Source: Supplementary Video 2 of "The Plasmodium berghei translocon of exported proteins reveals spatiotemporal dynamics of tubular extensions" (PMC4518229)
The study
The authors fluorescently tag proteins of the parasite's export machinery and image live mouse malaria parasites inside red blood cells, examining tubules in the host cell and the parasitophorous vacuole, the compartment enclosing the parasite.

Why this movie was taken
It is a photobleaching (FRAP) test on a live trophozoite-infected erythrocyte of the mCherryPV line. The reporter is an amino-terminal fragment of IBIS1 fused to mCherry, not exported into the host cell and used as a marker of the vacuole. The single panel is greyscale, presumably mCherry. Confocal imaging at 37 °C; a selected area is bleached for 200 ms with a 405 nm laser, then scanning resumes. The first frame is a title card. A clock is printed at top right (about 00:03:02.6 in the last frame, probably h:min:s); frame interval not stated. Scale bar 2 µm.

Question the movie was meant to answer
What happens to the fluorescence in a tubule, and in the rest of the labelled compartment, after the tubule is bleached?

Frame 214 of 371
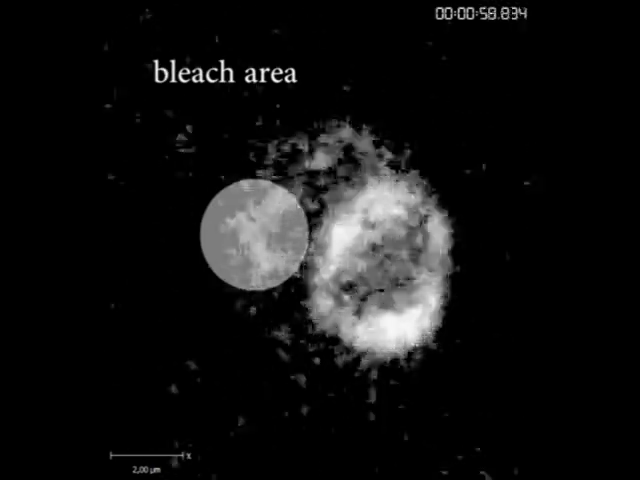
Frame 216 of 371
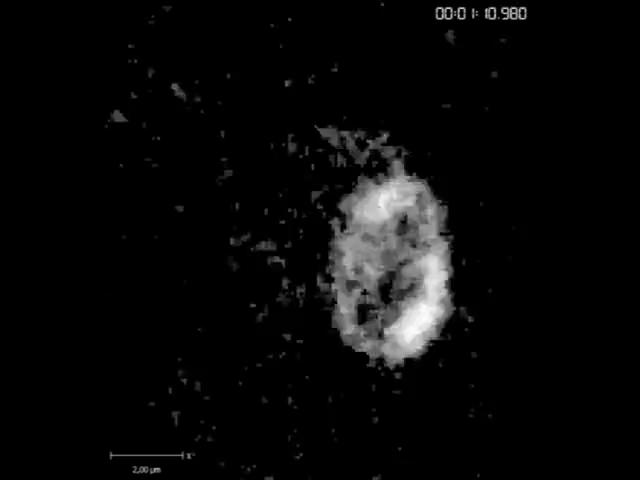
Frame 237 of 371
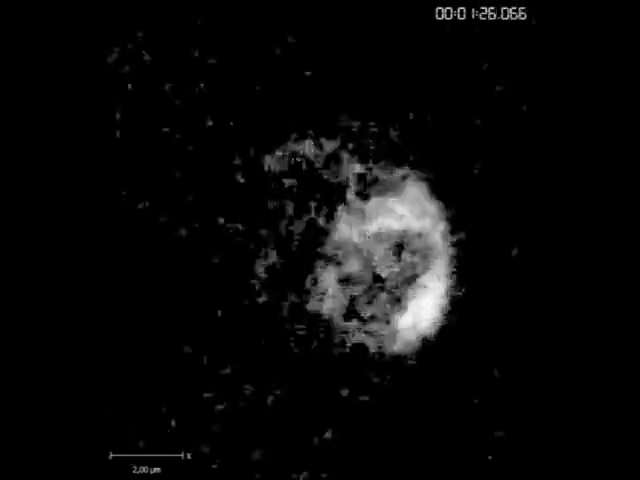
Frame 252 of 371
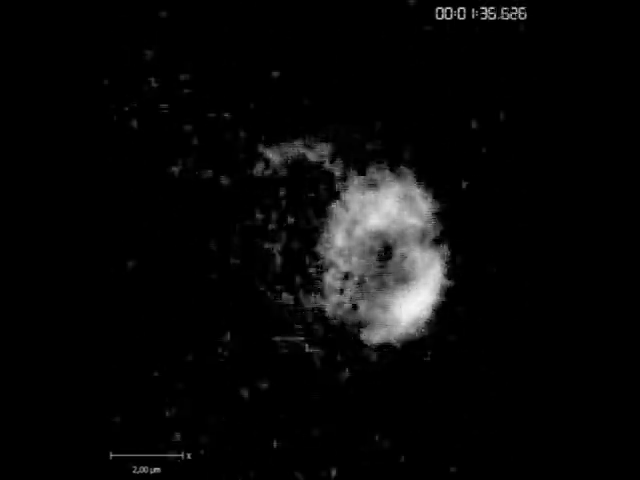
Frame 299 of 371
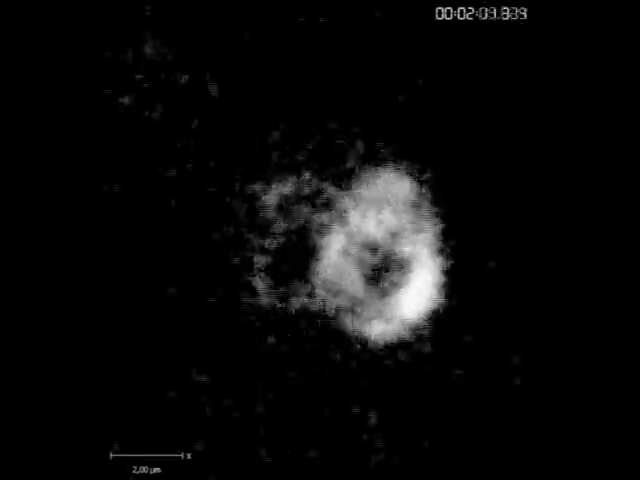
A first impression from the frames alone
Bleached loop stays dark for tens of seconds beside a labelled upper limb, then reappears in a step. Seen: after the clock gap (58.8 to 71.0 s) the target holds only specks. The upper limb is a clear arch at 86-99 s (frames 237-254) while the loop beyond it stays nearly empty. The loop is readable again by 121 s (frame 286), and my notes place most of the return at about 115-119 s. Established: soluble protein in an open lumen a few micrometres long should even out in seconds, and simple diffusion gives a decelerating curve rather than a lag followed by a step. Inference: a neck, septum or collapsed segment may have blocked exchange and then opened, so that continuity between tubule and vacuole is gated or intermittent. The main rival is refocusing, because the near rim brightened in the same scans. Opening of a neck does not explain that rim gain.

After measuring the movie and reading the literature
Sudden tubule recovery comes with vacuole brightening
In one filmed cell a bleached loop of the malaria parasite's vacuole stays almost dark for about 45 seconds and then jumps back, but the vacuole also brightens in the same scans and the centre of its image shifts, so movement through the imaging plane is the likelier cause than a gate opening, although no focus marker exists to prove it.

No test in this movie can settle the cause: there is one cell, one bleach, one focal plane and no focus or membrane channel. What follows is seen unless marked as inference.

The malaria parasite extends tubules from its vacuole into the red cell. The first reader saw a bleached loop stay dark, then return suddenly, and suggested a gate. The observation holds. Loop plus lower-limb signal is flat at about a quarter of its pre-bleach level from 71 to 113 s, then rises 2.6-fold over about four scans centred on 115.5 s; a step fits better than an exponential. The upper limb is visible for much of that time. The loop is very dim, not empty.

The gate is not supported. In the same scans the vacuole gains signal, +263 units against the loop's +147 with fixed masks, including +7% away from the loop, and its centroid shifts about 6 pixels. Filling through a new opening should cost the in-plane vacuole a little. The three largest loop rises in the movie all come with far-vacuole gains, and one, at 32 s, precedes the bleach. Inference: cell and tubule moved through the confocal plane, and clipped black display made a dim loop look empty.

Several measurements weaken that reading. The farthest strip of the vacuole did not change; only 3 of the 8 largest far-vacuole steps came with a matching loop step; the 177 s rise has little vacuole gain and a noise jump; correlation falls from 0.76 to 0.40 without the key event; difference maps match poorly and sharpness shows no jump. I put movement at about 70%, a gate at 8%.

Slow exchange may be real. The rim beside the tubule was also depleted and refilled over tens of seconds (near/far ratio 0.45 to 0.75 before the step). Inference: a depleted source could delay the loop without a blocked neck.

The other FRAP movie, 1 of 1, shows no lag after its second bleach: signal rises from the start and an exponential beats a step in both boxes.

The paper plots this step. Figure 3b has the plateau, the jump near 115 s and a pre-bleach jump, while the text says only that signal recovered. Constricted or variable connections were already inferred for P. falciparum. What remains is a caution for this one trace: its timing should not be read as diffusion kinetics. Fast volumes with a membrane marker would decide.

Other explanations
1. Neck or collapsed segment opens at ~115 s (~8%). For: flat loop beside a labelled upper limb, step fit, gain concentrated at the loop side, farthest strip unchanged. Against: vacuole does not lose signal, similar joint rise before the bleach, no lag in Movie 3 (0 of 1).

2. Slow continuous refilling from a depleted vacuole rim, hidden by black clipping (~15% as the main cause; likely also contributes to the leading account). For: near rim fits an exponential of tau ~81 s better than a step (delta AIC 20); gradual rise in Movie 3. Against: does not produce the jump or the far-vacuole gain.

3. Detector gain change (~2%). For: several regions brighten together. Against: background flat, farthest strip unchanged, lower-right rim darkens.

4. A different, unbleached segment folding into the area (~5%). For: vivid tubule folding, upper limb fades by 109-114 s. Against: does not explain far-vacuole gain. Single-plane data cannot separate it from the leading account.

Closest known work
Nearest: PMC4518229 (opened, source): same cell, plateau and step plotted in Fig. 3b but not discussed; read as free diffusion. What is left as new is only the caution that the step is accompanied by vacuole brightening and probable movement.

PMC5007283 (opened, passages): review stating that in P. falciparum FRAP the tubovesicular network recovered in some instances and not in others, ring-stage vacuole 'beads' exchanged slower than free diffusion, probably through constrictions, and EM showed a possible constriction at the junction (citing Wickham 2001, Adisa 2003, Elford 1995; originals not opened). Same: restricted or variable connectivity. Different: species, and no lag then step in one tubule.

PMC7393353 (opened, passages): P. falciparum vacuole has wide and closely apposed (~9 nm) regions; no photobleaching passage found.

PMC6145888 (opened, passages): P. berghei vacuolar proteins in tubules; no FRAP passage found.

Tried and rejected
Repeated or blended frames as source of the step: the rise spans several distinct scans. Pure gain or offset change: background flat, farthest strip unchanged, some regions darken. Truly empty loop: averages show a faint arc. Smooth recovery of the loop: much worse fit than a step. Moving vacuole mask: overstated vacuole gain, replaced by fixed masks. Difference maps (r 0.26 overall, 0.39 left half) and sharpness as proof of refocus: neither gave it. General loop-vacuole coupling: only partial, 3 of 8 large far-vacuole steps.

